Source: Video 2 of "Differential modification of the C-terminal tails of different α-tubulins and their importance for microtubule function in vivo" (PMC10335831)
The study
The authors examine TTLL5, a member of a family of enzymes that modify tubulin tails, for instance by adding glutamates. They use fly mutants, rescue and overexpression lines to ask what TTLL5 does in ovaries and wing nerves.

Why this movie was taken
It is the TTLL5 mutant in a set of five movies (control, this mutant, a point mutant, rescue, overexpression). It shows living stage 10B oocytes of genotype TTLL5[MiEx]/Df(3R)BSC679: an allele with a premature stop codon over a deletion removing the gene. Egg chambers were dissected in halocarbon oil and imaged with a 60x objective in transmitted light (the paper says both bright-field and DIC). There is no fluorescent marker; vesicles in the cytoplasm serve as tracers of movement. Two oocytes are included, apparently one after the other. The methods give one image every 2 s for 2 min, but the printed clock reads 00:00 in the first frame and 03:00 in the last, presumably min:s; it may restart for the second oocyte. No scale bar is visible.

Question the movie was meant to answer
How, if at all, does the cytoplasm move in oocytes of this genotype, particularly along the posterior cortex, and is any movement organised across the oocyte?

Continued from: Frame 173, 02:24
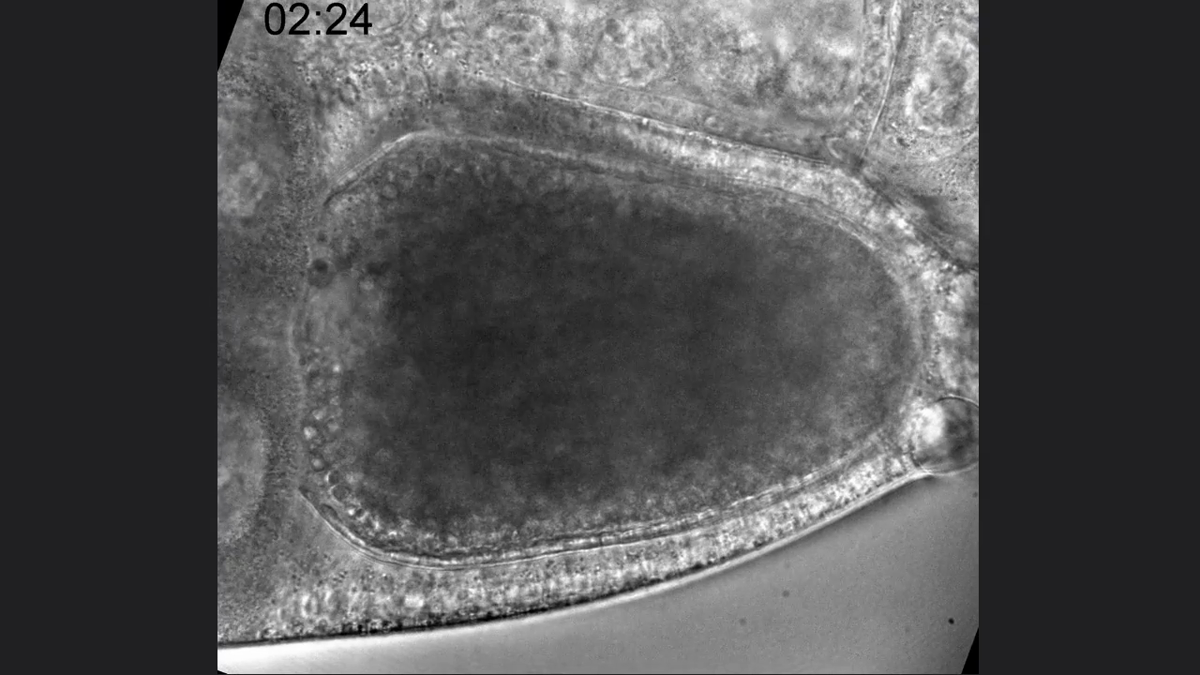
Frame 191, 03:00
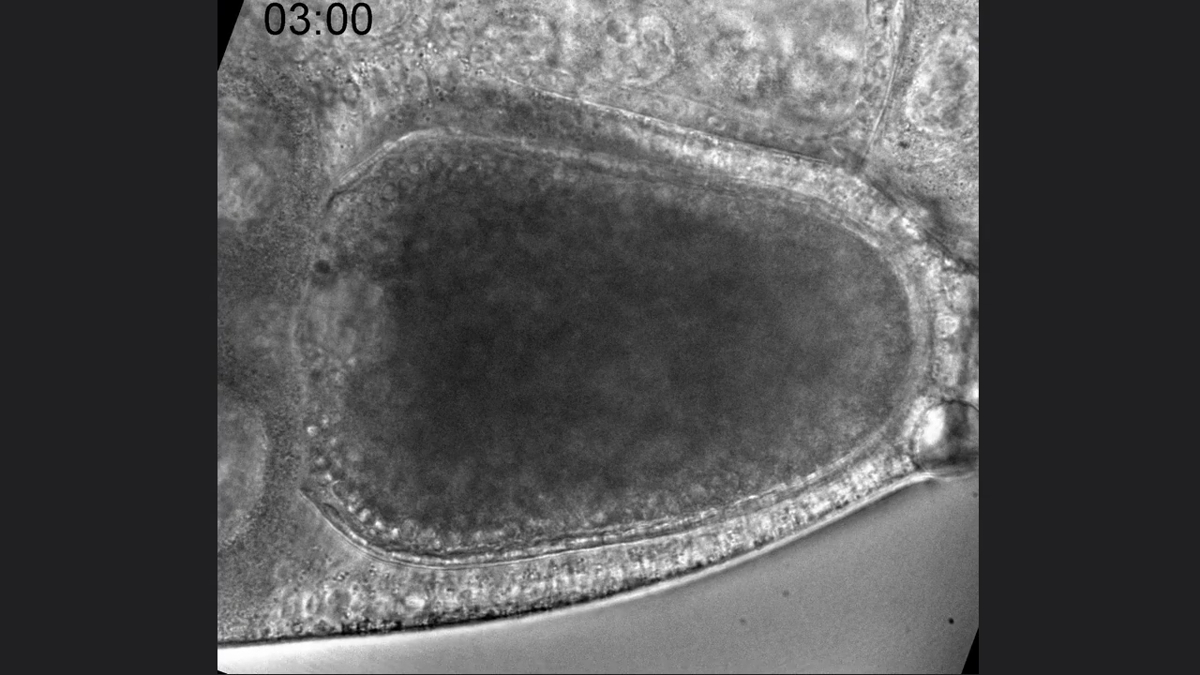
The second mutant oocyte completes three minutes with yolk still flowing through the middle of its core, toward the side facing the neighbouring chamber and partly toward the posterior. The anterior arm of the eddy is less regular than before. The posterior third also appears to shift toward the pole, but its follicle epithelium shifts with it, so at least part of this is movement of the chamber and does not establish a late posterior stream. A dark droplet at the anterior border holds its place through these last 36 s, and the vesicles in the anterior corner and beneath the lateral cortex keep their bands.

The pale anterior region now shows a rounder, clearer edge beside the yolk. This favours the oocyte nucleus over the unmixed ooplasm I also considered, and its steady position suggests it is still anchored.

With two oocytes alike, loss of TTLL5 probably spares kinesin-driven flow in the interior but leaves it unable to entrain the posterior cortical ooplasm. Tubulin modification could be needed for kinesin to pull effectively there, or for flow and microtubules to align along the cortex, although a peripheral actin mesh or slightly young stage could look the same.

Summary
In wild-type oocytes, kinesin-1 drives fast streaming once the cytoplasmic actin mesh starts to disappear in stage 10B. Two TTLL5 mutant oocytes, each followed from 00:00 to 03:00, still streamed through their yolky cores, but their posterior cortical ooplasm stayed nearly still.

In the first, core yolk crossed the oocyte from the side of the probable nucleus to the opposite side for all three minutes, at roughly 6% of the oocyte's length per minute, while a bright vesicle near the posterior cortex held its place beyond 02:24. In the second, yolk circled in a slow eddy through the anterior and middle, and the probable nucleus and anterior droplets stayed put beside it.

Both oocytes had grown, accumulated yolk and been enclosed by follicle epithelium. Loss of TTLL5 probably alters where kinesin-driven force entrains the cytoplasm instead of abolishing it: oocytes without kinesin-1 have no flow at all (PMC2034408). A mesh lingering near the cortex, a slightly young stage or an oblique view of a rotation could look similar.

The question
The cytoplasm does move, and movement is organised within the core: one transverse current in the first oocyte, one eddy in the second. It is not a circulation that includes the posterior cortex. Averaged over most of each recording, ooplasm just inside the posterior cortex moved about 1.4 and 1.6% of oocyte length per minute in the mutants, against about 8 and 12% in the two control oocytes, where streams sweep round the posterior. The rescued oocytes regained posterior flow (about 12 and 4%), and the point mutant's posterior was also nearly still while its anterior core circulated. This agreement supports TTLL5 loss as the cause. Core speed differed less: about 4% in these mutants, 7% in controls and 3% in rescued oocytes. Two oocytes per genotype, exact stage, viewing angle, scarce posterior tracers and slight chamber movement in the second oocyte limit the conclusion.

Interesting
1. The core moves while the posterior rim is quiet. Since the mesh starts to disappear from the centre in wild type (PMC2034408), a rim of residual mesh could confine the flow; so could weak kinesin force on cortical microtubules. High confidence in the pattern, low in its cause; imaging actin, microtubules and flow together in staged mutant and rescued oocytes would separate these.

2. The first oocyte's current runs across the long axis. Streaming vortices often rotate around that axis in wild type (PMC13622435), which would look transverse in one plane and slow at the pole. Moderate confidence that this needs excluding; flow measured at several depths would show whether the whole posterior is slow.

3. The second oocyte's probable nucleus lies near the middle of the anterior margin, whereas the first's lies closer to a corner (00:00, 03:00). This could mean faulty nuclear anchoring, but a dorsal viewing angle is as likely. Low confidence; lamin and Gurken staining in oriented, staged egg chambers would test it.

